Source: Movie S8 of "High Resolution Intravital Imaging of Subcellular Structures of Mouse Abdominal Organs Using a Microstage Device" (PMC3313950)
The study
The authors place abdominal organs of living, anaesthetised mice on a small metal support, the microstage, meant to limit motion from breathing and heartbeat, and image them with a laser scanning microscope and a stick-type water-immersion objective (27×, 0.67 NA).

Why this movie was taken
It is one of two movies used to follow GFP–LC3 structures over time in the pancreas. The mouse is a GFP–LC3 transgenic starved for 24 h. Left panel (green): pancreatic acinar cells; GFP–LC3 labels autophagic membranes (autophagosomes and their precursors, phagophores) as bright dots. Right panel (red): vasculature of the same tissue, labelled with an injected near-infrared AngioSense probe (680 or 750; which one is not stated for this movie). Single focal plane, acquired at 0.6 Hz (about 1.7 s per frame); severely distorted frames were removed, so intervals may be uneven. No clock is printed and total duration is not stated. Remaining tissue motion can distort or streak some frames. Scale bar 20 µm.

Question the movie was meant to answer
How do GFP–LC3-labelled structures in acinar cells behave over time in the living, starved mouse?

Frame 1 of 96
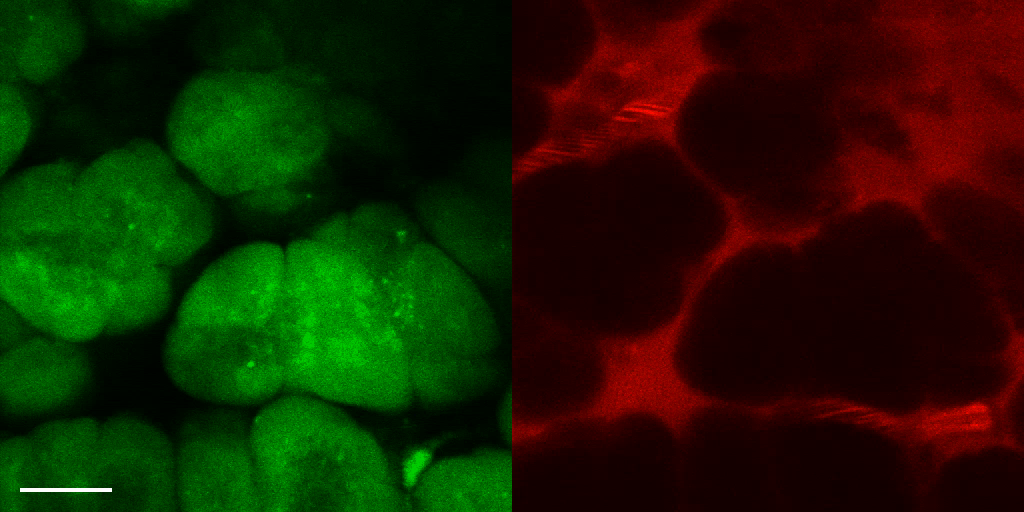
Pancreatic acinar cells make and store digestive enzymes. They sit in rounded acini, with their bases facing the blood supply and their apices facing a small central lumen. Here the acini exclude AngioSense, which fills the spaces between them. It marks capillaries, but its broad spread suggests that some probe has also entered the interstitium, as pancreatic capillaries are fenestrated. The oblique streaks in two channels are probably blood cells crossing during the scan, which would mean the tissue is still perfused.

In other work, fasting lowers insulin and amino acid signalling, relieving mTORC1's brake on autophagy. LC3 is then lipidated onto phagophores, which close into autophagosomes and fuse with lysosomes, recycling cytoplasm into usable nutrients.

After 24 h of starvation, GFP–LC3 is still mostly diffuse, consistent with a large unlipidated pool, and its level differs between neighbouring cells. Autophagic structures are already present as dots of roughly 1 µm. They cluster in the interior of the large central acinus, probably toward the apical side, while the nearby acinus above it shows few in this plane. A single frame gives abundance, not flux: many dots could mean rapid formation or slow clearance. The movie will test whether they move, appear or vanish over seconds.

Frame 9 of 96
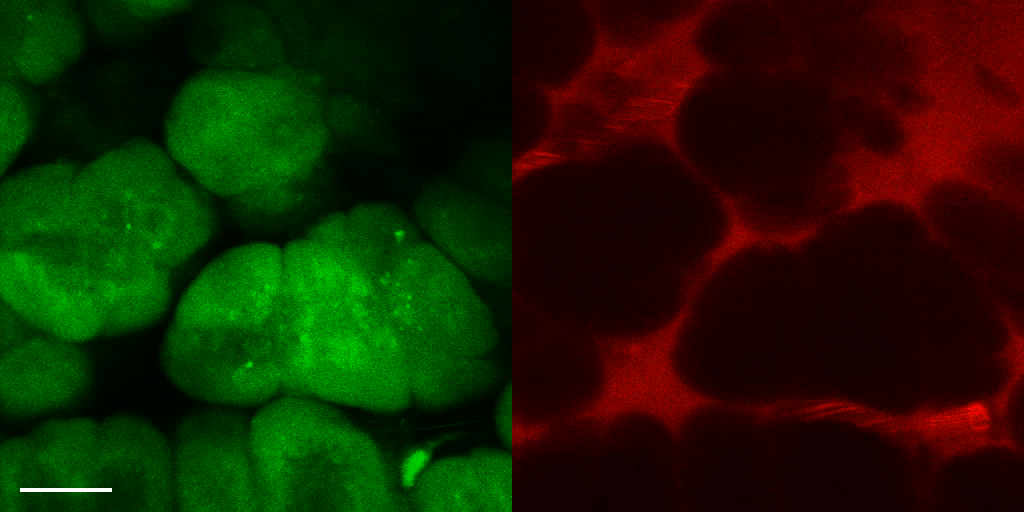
The autophagic structures stay largely in place, so rapid long-range transport is not evident. Each image is held for four frames, so this rests on three separate scans, at frames 1, 5 and 9, in which the main GFP–LC3 dots inside the large acinus keep much the same arrangement. In other cells, autophagosomes take minutes to form and mature, and motor-driven runs along microtubules can be intermittent; crowded rough ER and zymogen granules may also restrict movement here.

Some structures do differ between scans. The isolated dot near the edge of the large acinus dims at frame 5 and brightens at frame 9, when a spot also brightens beside a round, probably nuclear, dim area in the left acinus and the dot below the upper acinus fades. Acinar outlines change between the same scans, so the tissue probably shifted slightly in depth. This is not good evidence for autophagosome formation or clearance.

A blood cell carrying GFP–LC3, perhaps a leukocyte or platelet, probably crosses the capillary beneath the large acinus at frame 9, drawn as one thin slanted line inside the AngioSense-filled lumen and absent from the earlier scans. If the lines were scanned evenly over 1.7 s, its slope implies roughly 0.4–0.7 mm/s. The changing streaks in both vessels also support continuing flow.

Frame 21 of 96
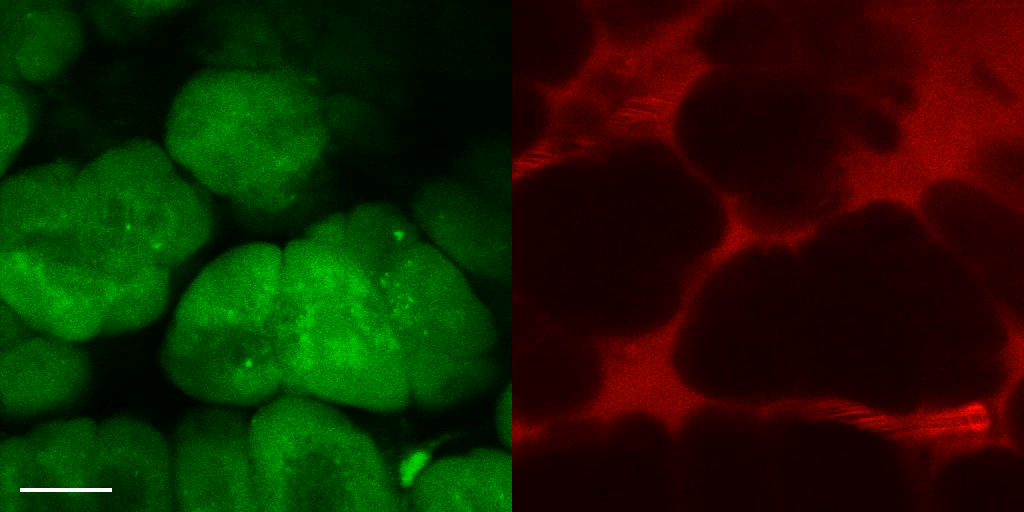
The clearest change is in blood flow through the capillary beneath the large acinus. In one scan, held through frames 13–16, its oblique streaks give way to discrete dark gaps about the size of blood cells within the AngioSense-filled plasma; by frame 17 the streaks are back. Fast cells are smeared by the line scan while slow ones keep their shape, so flow probably slowed in this segment. Being caught in a single scan, the slowing may have lasted only a second or so, although removed frames leave its length open. The upper vessel stays streaked, which argues for a local hesitation, perhaps from a leukocyte or upstream vessel tone, though tissue motion is possible; the uppermost tissue is briefly displaced at frames 17–20.

The autophagic structures meanwhile hold their places over the four scans. The dots in the left acinus, the apical-looking cluster and the isolated dot near the edge of the large acinus all persist, and the isolated dot stays about 4.5 µm from the cleft beside its cell. They are therefore durable over these scans, with no clear formation, fusion or clearance.

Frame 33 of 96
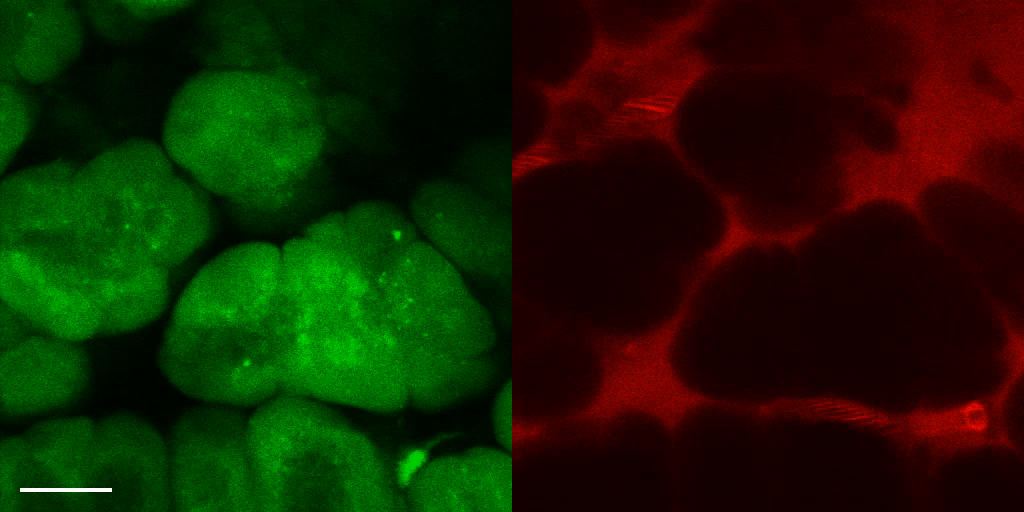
The autophagic structures still hold their positions, which fits slow turnover or confinement within the acinar cytoplasm. The apical-looking cluster, the isolated dot near the edge of the large acinus and the dot in its left-hand cell can all be followed through the interval. Small shifts within the cluster, fading in the left acinus and the isolated dot's change from a wedge to a more compact form could be sub-micron remodelling. A slight focal change is at least as likely, since band-like distortions show that the tissue moved. Formation, fusion or clearance is still not evident.

Blood keeps moving past the acini, as the streaks in both vessels persist with changing patterns. Where the lower capillary ends in this plane, AngioSense forms a ring about 5 µm across, clearest at frame 33. This is probably the capillary turning out of the plane, with plasma or labelled wall around a core of blood cells; a lodged cell is less likely while streaks continue upstream or downstream.

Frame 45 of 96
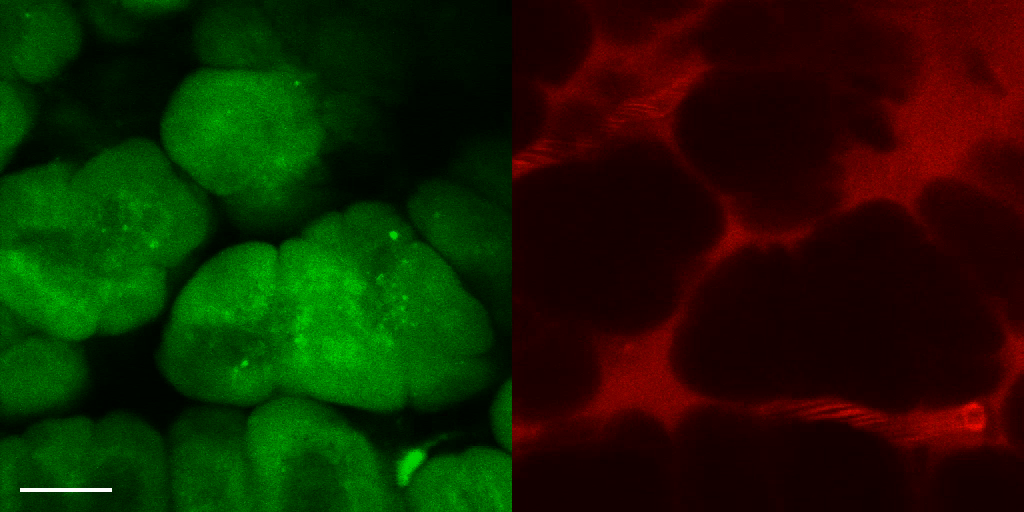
The autophagic structures remain durable and confined, and several apparent newcomers are better explained by tissue movement than by new autophagosome formation. In the single step to frame 37, a GFP–LC3 dot shows up at the edge of the upper acinus, where it stays through frame 45, and a group of finer dots appears inside that acinus, then partly fades. The acinus changes outline in the same step, and a faint acinus above it brightens, so a slightly different depth has probably come into focus. Elsewhere, autophagosome formation usually takes minutes, far longer than one step between scans should be.

The cluster in the large acinus keeps its general arrangement. The dot in that acinus's left-hand cell is now accompanied by a fainter neighbour about 2 µm away, and a dot in the left acinus is dimmer than before. The rounder isolated dot keeps its distance from the cleft beside its cell. None of these changes can be separated from refocusing, so no division, fusion or clearance is demonstrated.

The AngioSense ring stays fixed while blood streaks continue in the adjoining capillary. This favours a stable vessel bend or branch over a passing cell, although an adherent cell that leaves room for flow remains possible.

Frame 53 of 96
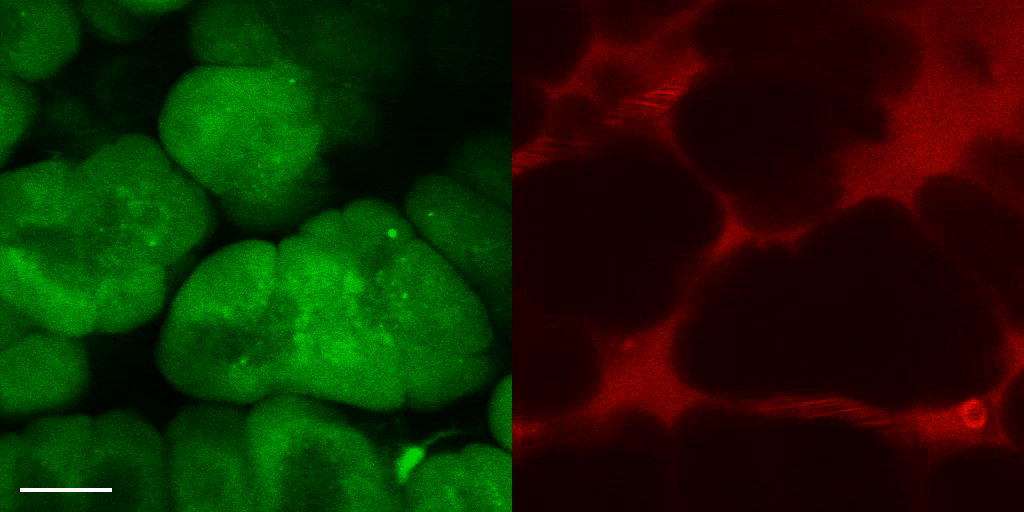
Blood flow in the capillary beneath the large acinus hesitates again. In one scan, held through frames 49–52, its oblique streaks break into rounded dark gaps in the AngioSense, as slower blood cells would, and they are back at frame 53, while the upper vessel stays streaked. A second pause in the same segment makes a single passing leukocyte less likely. This one coincides with a band of displaced tissue, so breathing or gut movement may have briefly squeezed the vessel or altered its driving pressure, though movement could also have distorted the streak pattern.

The AngioSense ring nearly fills in during that same scan, its core rising close to the brightness of its rim, and is dark-centred again at frame 53. Its contents therefore change from scan to scan, which favours the cross-section of a perfused vessel, with blood cells coming and going in its core, over a cell fixed in place.

The autophagic structures persist through this. The isolated dot in the large acinus holds its place, whereas part of the nearby cluster and a dot in the left acinus dim, and dots brighten in the small right-hand acinus and in the lower part of the upper acinus. These opposite changes come with shifted acinar outlines, so refocusing explains them better than clearance or formation.

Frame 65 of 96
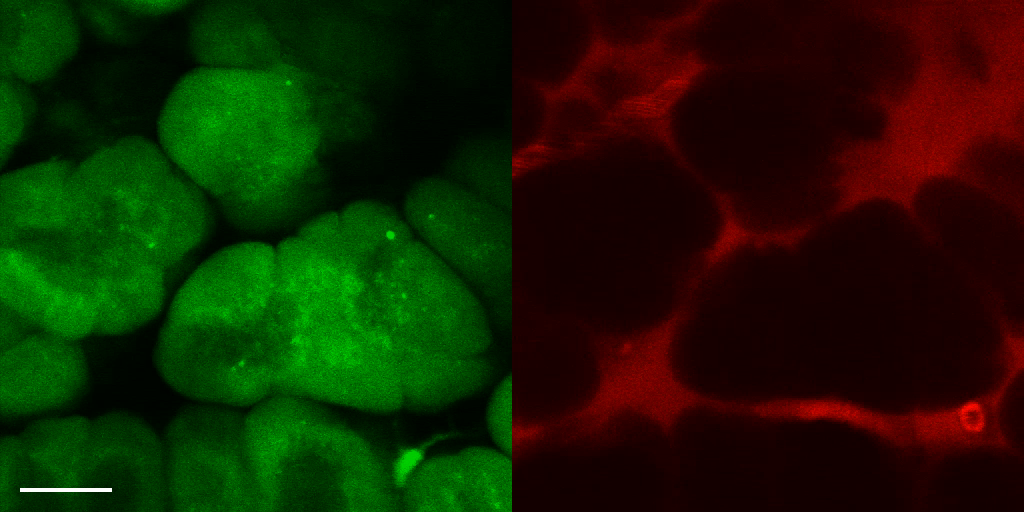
The capillary beneath the large acinus briefly carries plasma with few or no visible blood cells. Its oblique streaks persist in the scan ending at frame 64, then give way at frame 65 to a bright, nearly uniform AngioSense column, as expected when cells no longer exclude the probe. The upper vessel stays streaked, so perfusion continues there. In other microvascular beds, cells divide unevenly at branch points, leaving some capillaries with plasma gaps; that is probable here, but the focus may instead have moved into a cell-poor layer near the wall. Whether plasma is still flowing cannot be seen.

The AngioSense ring has a dark centre in the same scan, so blood cells probably still occupy the vessel seen there in cross-section; its core was partly filled at frame 57, which shows that its contents keep changing. If that vessel joins the capillary, cells in one limb and plasma in the other would fit uneven sharing at the junction.

The autophagic structures remain confined: the isolated dot and the cluster beside it persist, while fainter dots vary with tissue movement, without demonstrable formation, fusion or clearance. A brief displacement of the lowest tissue at frames 57–60 has reversed by frame 61.

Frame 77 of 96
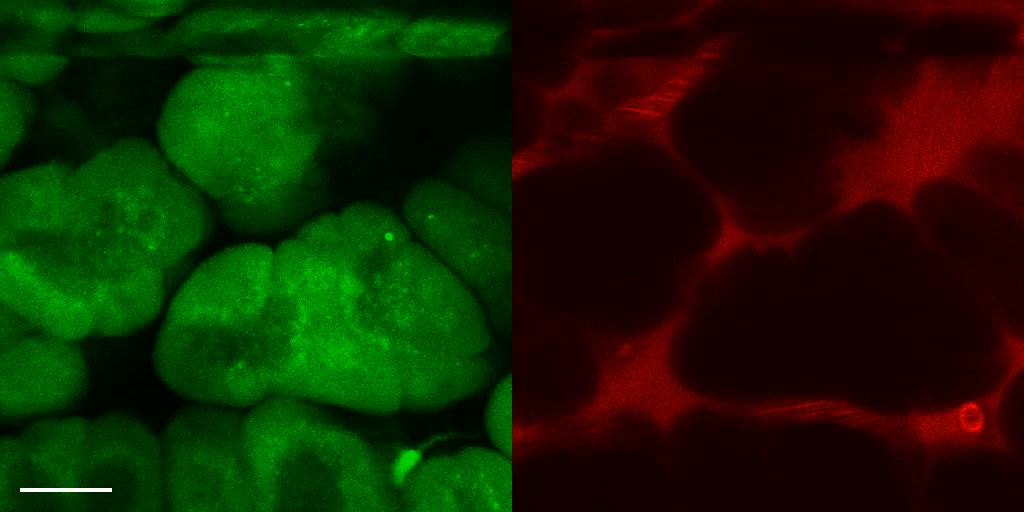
Blood cells re-enter the capillary beneath the large acinus, so its cell-poor spell was temporary. The uniform AngioSense column is a single scan, held to frame 68; oblique streaks are back at frame 69 and persist in the next two scans, to frame 77. The acinar borders change no more in this step than in others, which gives no special support to a focal shift and leaves a brief plasma gap the likelier reading. The ring keeps a mostly dark core of changing texture, as a perfused vessel in cross-section would.

The autophagic structures remain confined. The isolated dot in the large acinus and the dot in the small acinus to its right hold their places, while a bright dot in the neighbouring cluster fades over frames 69–73. It could have left the plane or lost GFP–LC3, so clearance is not established. The upper acinus, which had few dots at the start, now holds a loose group within a dim zone in its lower part. These built up across earlier scans as that zone came into view, so a new depth of the cell is a better explanation than a burst of autophagy.

At frame 77 the uppermost tissue is abruptly displaced in both channels while the acini below keep their places. This is probably a brief breathing or gut movement, and the dots in that band are not new autophagosomes.

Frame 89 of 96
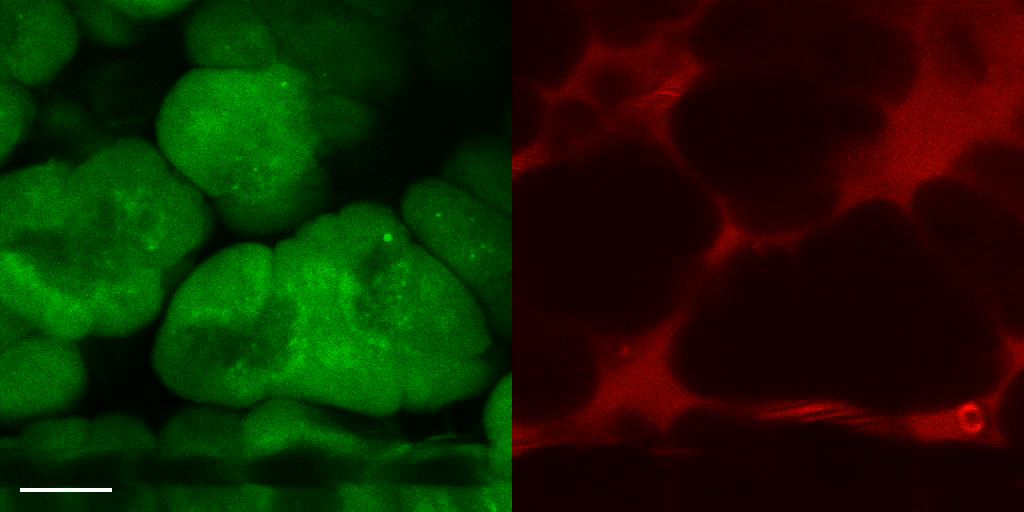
The autophagic structures stay confined to their cells, many of them beside the zymogen-rich pole. In the large acinus, clustered dots lie within and along zones where diffuse GFP–LC3 is dim, probably because packed zymogen granules exclude cytosol, and the upper acinus shows the same pairing of dots with a dim zone. This strengthens the apical reading, though no granule marker confirms it. The isolated dot and the small right-hand acinus's dots persist through frame 89. The dots of the large acinus's left-hand cell have faded from frame 81, and the cluster regroups slightly; small focal changes could produce both, so formation, fusion or clearance remains unproven.

The uppermost acini are back in place by frame 81 and the extra dots there are gone, confirming tissue displacement. A similar band crosses the lowest tissue at frame 89, hiding the body of a bright cell beneath the large acinus, which is not cell loss. Its thin process is still visible, reaching the vessel seen as the AngioSense ring and sending a faint branch up beside it. Such vessel contact suggests a pericyte or a perivascular stellate cell, though a macrophage is not excluded.

Blood-cell streaks continue in the lower capillary and the upper vessel, so perfusion persists, and the ring stays in place with a core that varies in darkness.

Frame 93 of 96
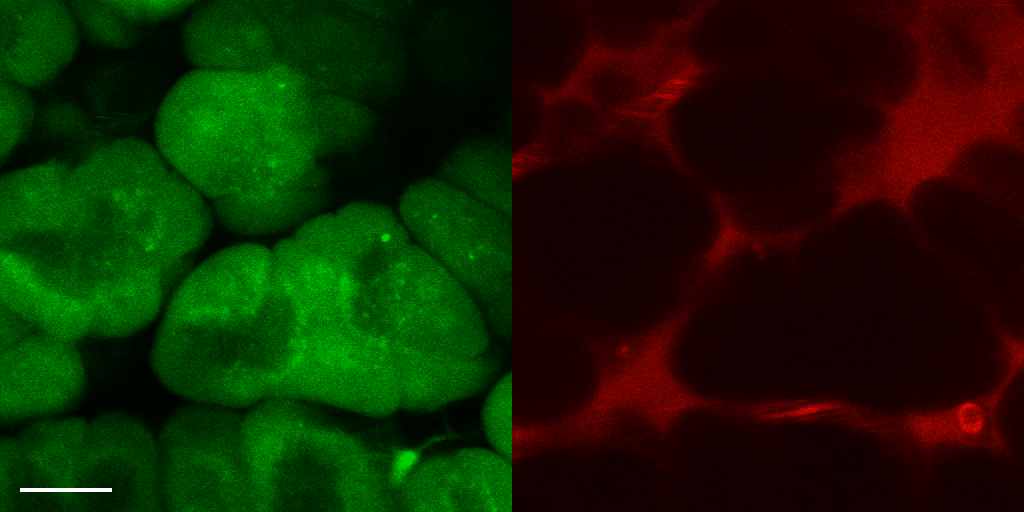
The bright stromal-looking cell beneath the large acinus is back at frame 93, along with the acini around it, so it had only been carried out of view by the band of tissue displacement. Its thin process forks at the AngioSense ring, with one branch following the vessel's side and the other passing beneath it. Contact of this kind fits a pericyte or a perivascular stellate cell better than a cell merely lying between acini, though no marker decides and a macrophage remains possible. Its strong, even GFP–LC3 probably reflects high transgene expression and does not by itself indicate more autophagy.

The autophagic structures remain confined. The isolated dot and those of the small right-hand acinus persist, while the faint dots in the large acinus's left-hand cell soften further. This comes in the same step as the tissue's return, so a slight focal change explains it better than clearance. Frames 89–92 are a single scan, so this comparison rests on two images.

Blood-cell streaks continue in both vessels. The AngioSense ring stays in place, but its core is brighter relative to its rim than in the previous scan, as expected if blood cells come and go within it.

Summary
Acinar cells in a starved, perfused pancreas keep GFP–LC3 as a diffuse pool plus small dots, the autophagic structures. In other work, fasting relieves mTORC1's brake on autophagy, and LC3 is lipidated onto phagophores, which become autophagosomes and fuse with lysosomes to recycle cytoplasm. Each image is held for four frames, so the movie contains 24 separate scans: about 40 s if consecutive at 1.7 s each, and longer by an unknown amount because distorted frames were removed.

Dots were present from frame 1 and stayed confined to their cells. The isolated dot in the large acinus lasted to frame 93. The brightest dots of its neighbouring cluster dimmed and rearranged, and those in that acinus's left-hand cell and one in the left acinus faded, while dots in the small right-hand acinus and the lower part of the upper acinus came into view. Acinar outlines changed and dim zones became more conspicuous over the same scans, so slow focal drift probably explains much of this.

Blood cells kept crossing the tissue. The lower capillary showed slowed-looking cells in two scans (frames 13–16 and 49–52) and a cell-poor column in one (frames 65–68). Tissue displacement recurred in single scans at its upper or lower border and reversed each time.

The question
The movie answers partly. Over 24 scans, GFP–LC3 structures are mostly confined, some are durable, and none shows visible long-range transport. The isolated dot shows this best: it stays about 4.5–5 µm from the cleft beside its cell in every scan. Its wedge shape becomes round by frames 37–41, possibly through remodelling or refocusing. The right-hand acinus's dots persist from frame 53 to frame 93.

Formation, fusion and clearance are not established. Dots fade in some places while others appear elsewhere; this could include real turnover, but a single drifting plane cannot show it. In the companion 12.5-min pancreas movie (Movie S5), where the field is steadier, some dots also persist beside dim zones while others fade or appear, so turnover may need minutes to show. Without a lysosomal marker or flux block, neither maturation nor autophagic rate can be judged.

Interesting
First, blood-cell traffic in the lower capillary is intermittent while the upper vessel stays streaked. The AngioSense ring nearby also changes its core from scan to scan, nearly filling in when the capillary's cells slow, so it is probably a perfused vessel in cross-section and not a lodged cell. Uneven cell partitioning at branches, changing vessel tone or compression by tissue movement could each contribute. I am moderately confident that the intermittency is real, but not of its cause. Fast line scans with labelled red cells and respiratory recording would test it.

Second, many dots lie beside dim, probably zymogen-rich zones in both the large and upper acini. Autophagy may concentrate near the apical pole, but this need not mean that granules are the cargo: selective autophagy of zymogen granules is reported to be triggered by hyperstimulation and not by starvation (PMC3329151). Confidence is low to moderate, as one plane can miss dots. Volumetric imaging with granule, lumen and lysosome markers, in fed and starved mice with and without a lysosomal block, would test this.

Third, a bright GFP–LC3 cell extends a thin process between acini that forks around the ring-shaped vessel. This contact favours a pericyte or perivascular stellate cell, and thin stellate cells are known on the basal surface of acini (PMC9809903). I am fairly confident that it is not acinar, but unsure of its type. Lineage reporters or staining for desmin, NG2 and F4/80 would help.

